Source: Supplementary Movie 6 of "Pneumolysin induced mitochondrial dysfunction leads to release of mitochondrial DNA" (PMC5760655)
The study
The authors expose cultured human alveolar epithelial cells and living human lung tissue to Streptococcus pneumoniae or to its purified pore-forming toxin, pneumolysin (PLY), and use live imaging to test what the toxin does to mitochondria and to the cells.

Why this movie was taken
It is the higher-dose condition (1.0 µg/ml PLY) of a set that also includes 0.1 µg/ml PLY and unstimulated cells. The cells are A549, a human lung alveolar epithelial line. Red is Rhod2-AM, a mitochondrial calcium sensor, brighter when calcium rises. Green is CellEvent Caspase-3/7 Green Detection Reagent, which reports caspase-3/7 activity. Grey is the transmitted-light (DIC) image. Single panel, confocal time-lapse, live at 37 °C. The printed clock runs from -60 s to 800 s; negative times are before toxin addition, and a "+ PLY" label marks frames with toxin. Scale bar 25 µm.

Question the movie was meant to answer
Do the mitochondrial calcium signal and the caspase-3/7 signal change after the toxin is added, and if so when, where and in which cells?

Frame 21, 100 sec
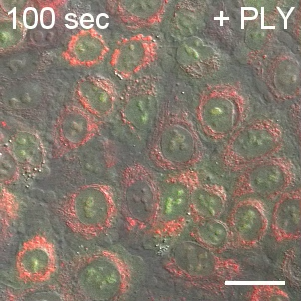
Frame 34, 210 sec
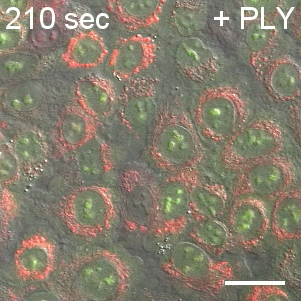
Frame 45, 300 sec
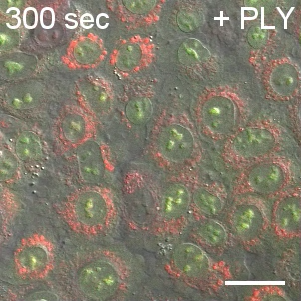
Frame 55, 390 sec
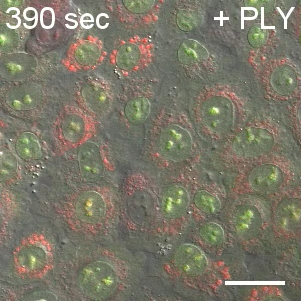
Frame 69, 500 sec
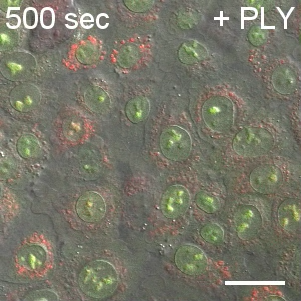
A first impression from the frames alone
The caspase-3/7 reporter appears within tens of seconds, mainly in nucleoli, and plateaus without apoptotic breakup. Seen: reporter signal is present in a few nuclei by about 30 s, in most by 100 s and in nearly all by 210 s, brightest in nucleoli. A diffuse haze of the same signal appears in the cytoplasm of many cells. Nuclei shrink but do not fragment, and cells stay spread. Known: executioner caspase activation usually takes many minutes to hours; the cleaved reagent fluoresces on binding nucleic acid, mainly in nuclei. Inference: part of the signal may be probe or already fluorescent product entering through pores and binding RNA, or cleavage by another protease. In this system the reporter may therefore act as a permeability marker.

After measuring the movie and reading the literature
Caspase dye lights nuclei within 100 seconds
After a high dose of a bacterial pore-forming toxin, a dye meant to report cell-death enzymes lit up all 26 measured lung-cell nuclei within 100 seconds, brightest at their nucleoli; whether this shows the enzymes or only dye binding in damaged cells was not tested.

The tests that would decide what this signal means (caspase inhibition or knockout, an impermeant dye in the same cells, permeabilisation without caspase, early cleavage blots) are absent from these movies and from the source text I read. The cause therefore stays open.

Pneumolysin punches large holes in cholesterol-containing membranes. Here A549 cells receive 1.0 ug/ml while carrying a mitochondrial calcium dye (red) and a DEVD-peptide dye (green) designed to light up after caspase-3/7 cuts it and it binds nucleic acid.

The observation stands. With duplicated frames removed, red jumps at 10 s; green is a trace in two cells at 30 s, passes threshold in 18 of 26 measured nuclei by 60 s and in 26 of 26 by 100 s, with a median half-rise at 95 s. The 26 were chosen because they end up green; at least one neighbour shows the red rise and no nuclear green. Signal is brightest over nucleoli seen in DIC, and no nucleus was seen to fragment. Two corrections: the lower-central cell ties with another as earliest, and the plateau belongs to the field average, since nucleolar signal is higher at 800 than at 210 s in 20 of 22 hand-placed nuclei. Green is absent in both same-reporter controls, at most 2.9 grey levels against 98 here.

The authors plot this signal and read it as caspase-3/7 activation lagging calcium. Three facts invite doubt: the speed; their report of no cytochrome c or AIF release; and another group's pneumolysin-treated, propidium-positive A549 cells, which were not FLICA-positive for caspase-3/7. In the paper's Syto82 movie a dye that needs no cleavage also reaches nuclei at this dose (38 nuclei).

Several measurements cut the other way. Syto82 is half-risen about 55 s before the reporter and dips at 150 s; it is permeant and follows membrane potential. Calcein is lost slightly later than green rises. At 0.1 ug/ml, nuclei change in DIC and calcein falls by nearly half by 800 s, yet no green appears in the reporter movie. Cells with stronger red rise light up earlier (rho -0.63), as a calcium-driven protease would predict. The reagent is already permeant and its uncut form should bind poorly.

I put dye binding in damaged cells at just under one half, true fast caspase-3/7 activity at about a quarter and another protease at a fifth. The signal, its speed and its plateau are already in Figure 3; what is added is per-nucleus timing and a caution, not new biology.

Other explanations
A. Genuine fast caspase-3/7 activity, the authors' reading (about 25-30%). For: reporter design, dose dependence, lag after calcium, rho -0.63 above (loading may confound). Against: speed and synchrony, no cytochrome c/AIF release, FLICA-3/7 negative elsewhere. Not tested here.
B. DEVD cleavage by another calcium-activated or released protease (about 20%). For: calcium rises first. Against: nothing; untested.
C. Bleed-through, DIC contrast, focus or display scaling (under 3%). Against: red jumps at 10 s, green crosses threshold from 40 s; red falls while green rises; baseline and controls flat. These do explain the 400 s step and part of the haze.
D. Missing signal at 0.1 ug/ml due to gain or loading: possible for that movie, but Fig 3C, n=3, has the same dose order.

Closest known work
Nearest: PMC5760655 (source; opened): same signal, speed and plateau, read as caspase-3/7 activation. Left as new: per-nucleus timing in 26 nuclei, nuclear signal still rising after the field plateau, and an untested caution about the probe.
PMC5895757 (opened): A549 and bronchial cells with pneumolysin; propidium-positive cells FLICA positive for caspase-2 and -10, not -1 or -3/7. Same toxin and cell line, other probe; its exact timing was not found in the passages read and its Supplementary Fig 6 was not seen. Does not test CellEvent.
PMC8289853 (opened for keywords): dyes and permeabilisation; nothing found on CellEvent or nucleoli.
Abstract only: PMC11209487 (pneumolysin pores by propidium, LDH and calcium in glia); PMC3395620 (Listeria membrane damage and caspase-7).
No paper found reports false CellEvent nuclear signal after a pore-forming toxin, but the search covers titles and abstracts only.

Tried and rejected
Bleed-through or DIC contrast as the source of green: rejected. Red dye moving to nucleoli as an independent leak marker: rejected, red and green correlate at about 1.0 within most nuclei; one cell only has an independent late red nucleolus. True nuclear steady state after 200 s: rejected. Unique first cell: rejected, two tie. Calcein correlation as evidence: rejected. Cytoplasm-to-nucleus transfer as evidence for leak: dropped, because the 400 s step and free cut dye give the same. Nuclear prominence at 0.1 ug/ml as proof of permeabilisation: not usable.

